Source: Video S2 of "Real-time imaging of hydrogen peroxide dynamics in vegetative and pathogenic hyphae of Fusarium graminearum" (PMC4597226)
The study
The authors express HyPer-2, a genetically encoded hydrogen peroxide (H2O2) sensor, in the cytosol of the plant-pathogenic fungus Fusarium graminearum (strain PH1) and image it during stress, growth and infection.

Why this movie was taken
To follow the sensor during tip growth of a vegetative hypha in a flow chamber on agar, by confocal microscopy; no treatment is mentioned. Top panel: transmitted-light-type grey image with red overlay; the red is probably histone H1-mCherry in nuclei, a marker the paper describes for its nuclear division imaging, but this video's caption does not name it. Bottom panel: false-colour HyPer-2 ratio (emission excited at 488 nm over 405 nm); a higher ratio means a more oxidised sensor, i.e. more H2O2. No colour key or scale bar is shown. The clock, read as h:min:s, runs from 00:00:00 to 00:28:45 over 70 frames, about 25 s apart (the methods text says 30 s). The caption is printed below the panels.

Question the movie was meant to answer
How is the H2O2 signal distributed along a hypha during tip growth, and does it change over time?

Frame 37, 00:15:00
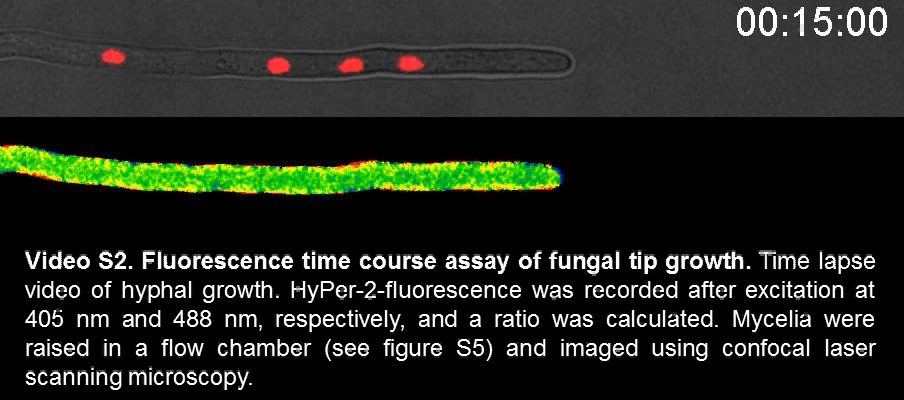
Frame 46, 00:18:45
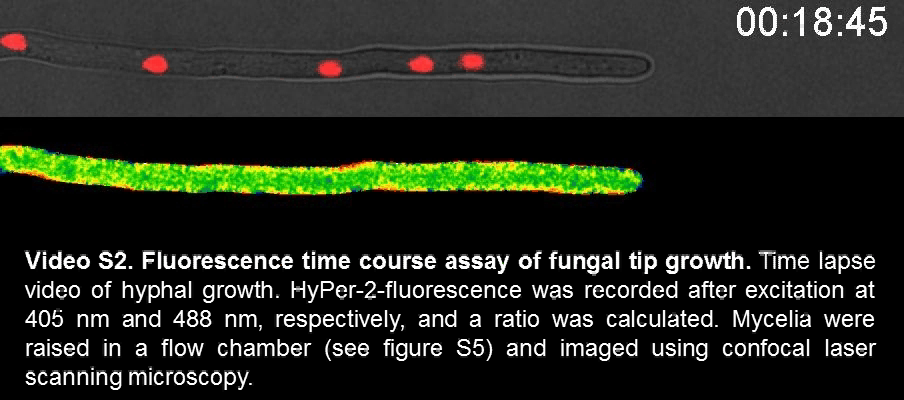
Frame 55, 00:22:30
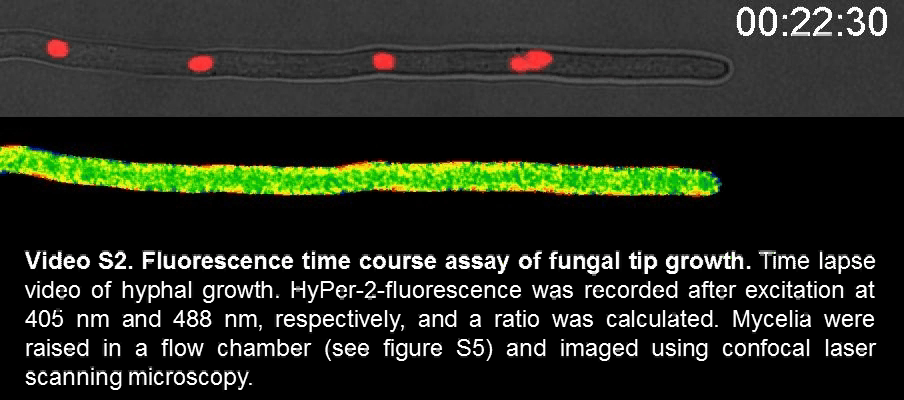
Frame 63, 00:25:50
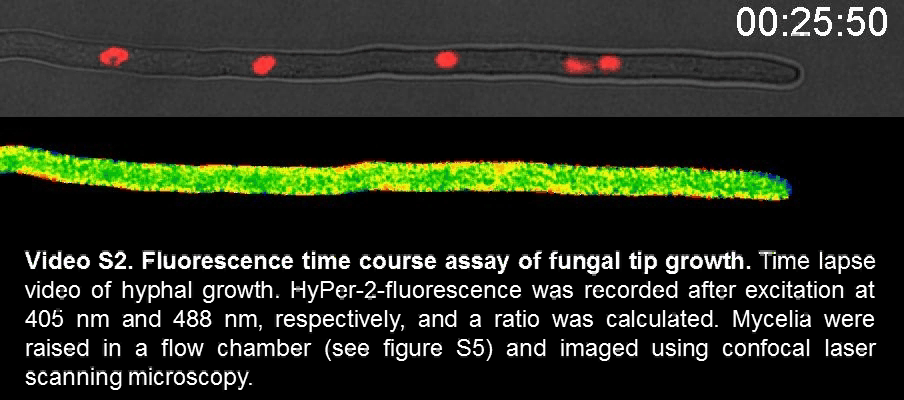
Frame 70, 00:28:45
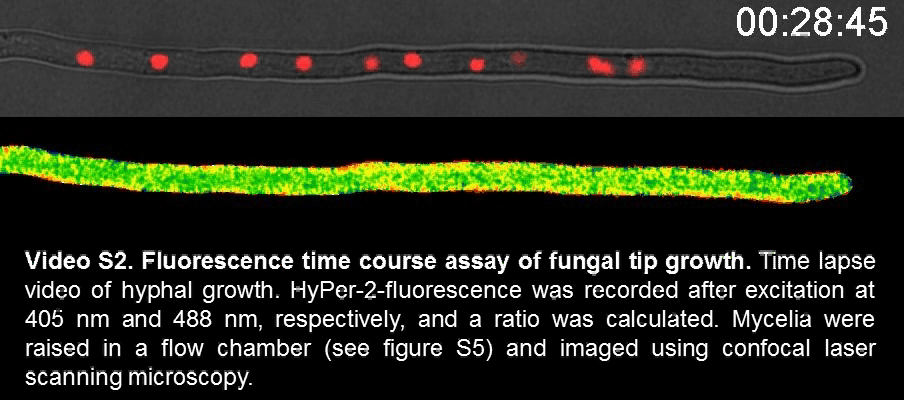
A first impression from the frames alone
Mitosis spreads tipward at near-constant speed and reaches the second nucleus about when extrapolation predicts. Frames show the fifth nucleus split by 00:26:15, the fourth by 00:27:05, the third by 00:28:20, and the second elongated and lobed at 00:28:45. By eye, the two measurable steps give similar speeds, roughly six to seven hyphal widths per minute. Carrying that speed forward puts the wave at the second nucleus near the last frame, where it is lobed. A simple diffusing signal should slow with distance, so near-constant speed hints at a self-regenerating (trigger-wave) cell-cycle signal. Cdk1 trigger waves are known from frog egg extracts, and parasynchronous division from Aspergillus nidulans. The mechanism here is inference from three or four nuclei at 25 s sampling. Pre-set, age-graded nuclear timers remain possible.

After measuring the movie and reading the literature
Nuclei divide in sequence toward the hyphal tip
In one growing Fusarium hypha, three of the five visible nuclei divided one after another toward the tip within about two minutes, but the movie cannot show whether this spread at constant speed or reached the second nucleus.

What cannot be tested comes first: mechanism, repeatability and the fate of the two leading nuclei are beyond these files, because there is one hypha, one mitotic round and no later frames.

A Fusarium hypha is a tube in which nuclei share cytoplasm. Here 3 of 5 visible nuclei divide in sequence from older tube toward the tip. The fifth from the tip is two bodies in frame 64, the fourth in frame 66, the third in frames 69-70. Halved area and red signal in the first two, and a stable wall, show that the order is real. If the five were exchangeable, such an ordered start would arise by chance about once in 30. A daughter-sized body entering in frame 64 suggests, by inference, an earlier sixth division.

Constant speed is not established. Two intervals, 164 and 199 px, took 2 and 3 frames, each uncertain by up to a frame: 82 then 66 px per frame. Allowing for sampling, the second speed is 0.43-1.39 times the first, and 75% of draws slow down. Daughter separation suggests stronger slowing, 86 to 51; onset by eye suggests equality.

Arrival at the second nucleus is not shown. Extrapolation does put its split at about frame 70 (69.5-71.2), so the first reader's arithmetic stands. But its elongation in frame 70 (1.78) is less than in frames 62-65 (1.87-1.96), when it did not divide. Against a simple front, both leading nuclei stop advancing together from frame 66, before the third splits. That stall is outside the earlier baseline (0 of 194 windows), yet the three dividing nuclei did not stall beforehand, so its meaning is unknown.

No movie repeats this. Video S3 is a crop of frames 57-66 of this one, stamped at 30 s instead of 25 s, and Fig. S8 shows the same images. With scale bars that also appear to disagree, speed is only roughly 10-22 um/min.

The paper uses these divisions to report no H2O2 change; passages read do not mention order, nor do Figs S6, S7 and S9-S11. A parasynchronous mitotic wave is described for A. nidulans, and synchronous division within 5 minutes for A. oryzae. Constant-speed waves are measured in frog extract. What remains new is one F. graminearum example. A trigger wave, graded timers or a fading cue would all fit.

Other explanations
1. Self-regenerating Cdk1-type trigger wave. For: monotonic order; equal speed inside the error (ratio 0.43-1.39). Against: 75% of draws and daughter-separation matching lean to slowing; N1 and N2 stall together before N3 splits; estimated 10-22 um/min is below about 54-67 in frog extract, though cytoplasms differ. Two speeds cannot establish a law. About 0.15.
2. Graded nuclear timers (phase wave, no travelling signal). For: gives the same order without needing constant speed. Against: nothing measured here. About 0.4.
3. Decaying or diffusing cue. For: apparent slowing. Against: not outside error, and the strongest slowing rests on an out-of-focus daughter. About 0.2.
4. Chance order. Against: 1 in 30 for the five visible nuclei. About 0.05.
5. Segmentation, splice or drift artefact. Against: halved area and signal, clear daughters, stable walls. Below 0.02. Remaining weight: other coupling, or mixtures.
For N2's lobing, separately: ordinary deformation (seen in N2 in frames 62-65) or early mitosis; cannot tell.

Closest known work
Nearest opened: PMC7600787 (by keyword), a review stating that A. nidulans undergoes a parasynchronous mitotic wave. Same: graded near-synchronous division in a hypha. Differs: species; no speed in the passage. What is left as new: one F. graminearum example with order and rough timing.
PMC7275602 (opened): synchronous mitosis within 5 min in A. oryzae tip compartments by H2B-GFP, with large nuclear movement afterwards. Same readout and time span; differs in species, no propagation speed in passages read.
PMC4492595 (opened): parasynchronous mitosis in A. nidulans; a mutant study.
PMC12456952 (opened): restates synchronous division in A. oryzae.
PMC7755385 (opened): constant-speed mitotic trigger waves in Xenopus extract, about 54-67 um/min; cell-free, velocity measured.
PMC4470668 (by keyword): two Cdc2 kinases in F. graminearum; returned passage has no division order.
PMC4597226 (source): shows but, in passages read, does not discuss the order.

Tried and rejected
Video S3 as a replicate: rejected, same frames. N2 lobing as proof of mitosis: rejected, greater elongation in frames 62-65 without division, although such elongation is rare overall (6 of 220). Constant speed: neither shown nor excluded (ratio 0.43-1.39). N1/N2 stall as proof of mitosis: rejected, although the stall is real (0 of 194 windows), because N3-N5 did not stall before splitting. My earlier estimate of the N2 split (frames 70.5-71.5) is corrected to 69.5-71.2. Absolute speed: not firm, as two clocks and two figure scales disagree.

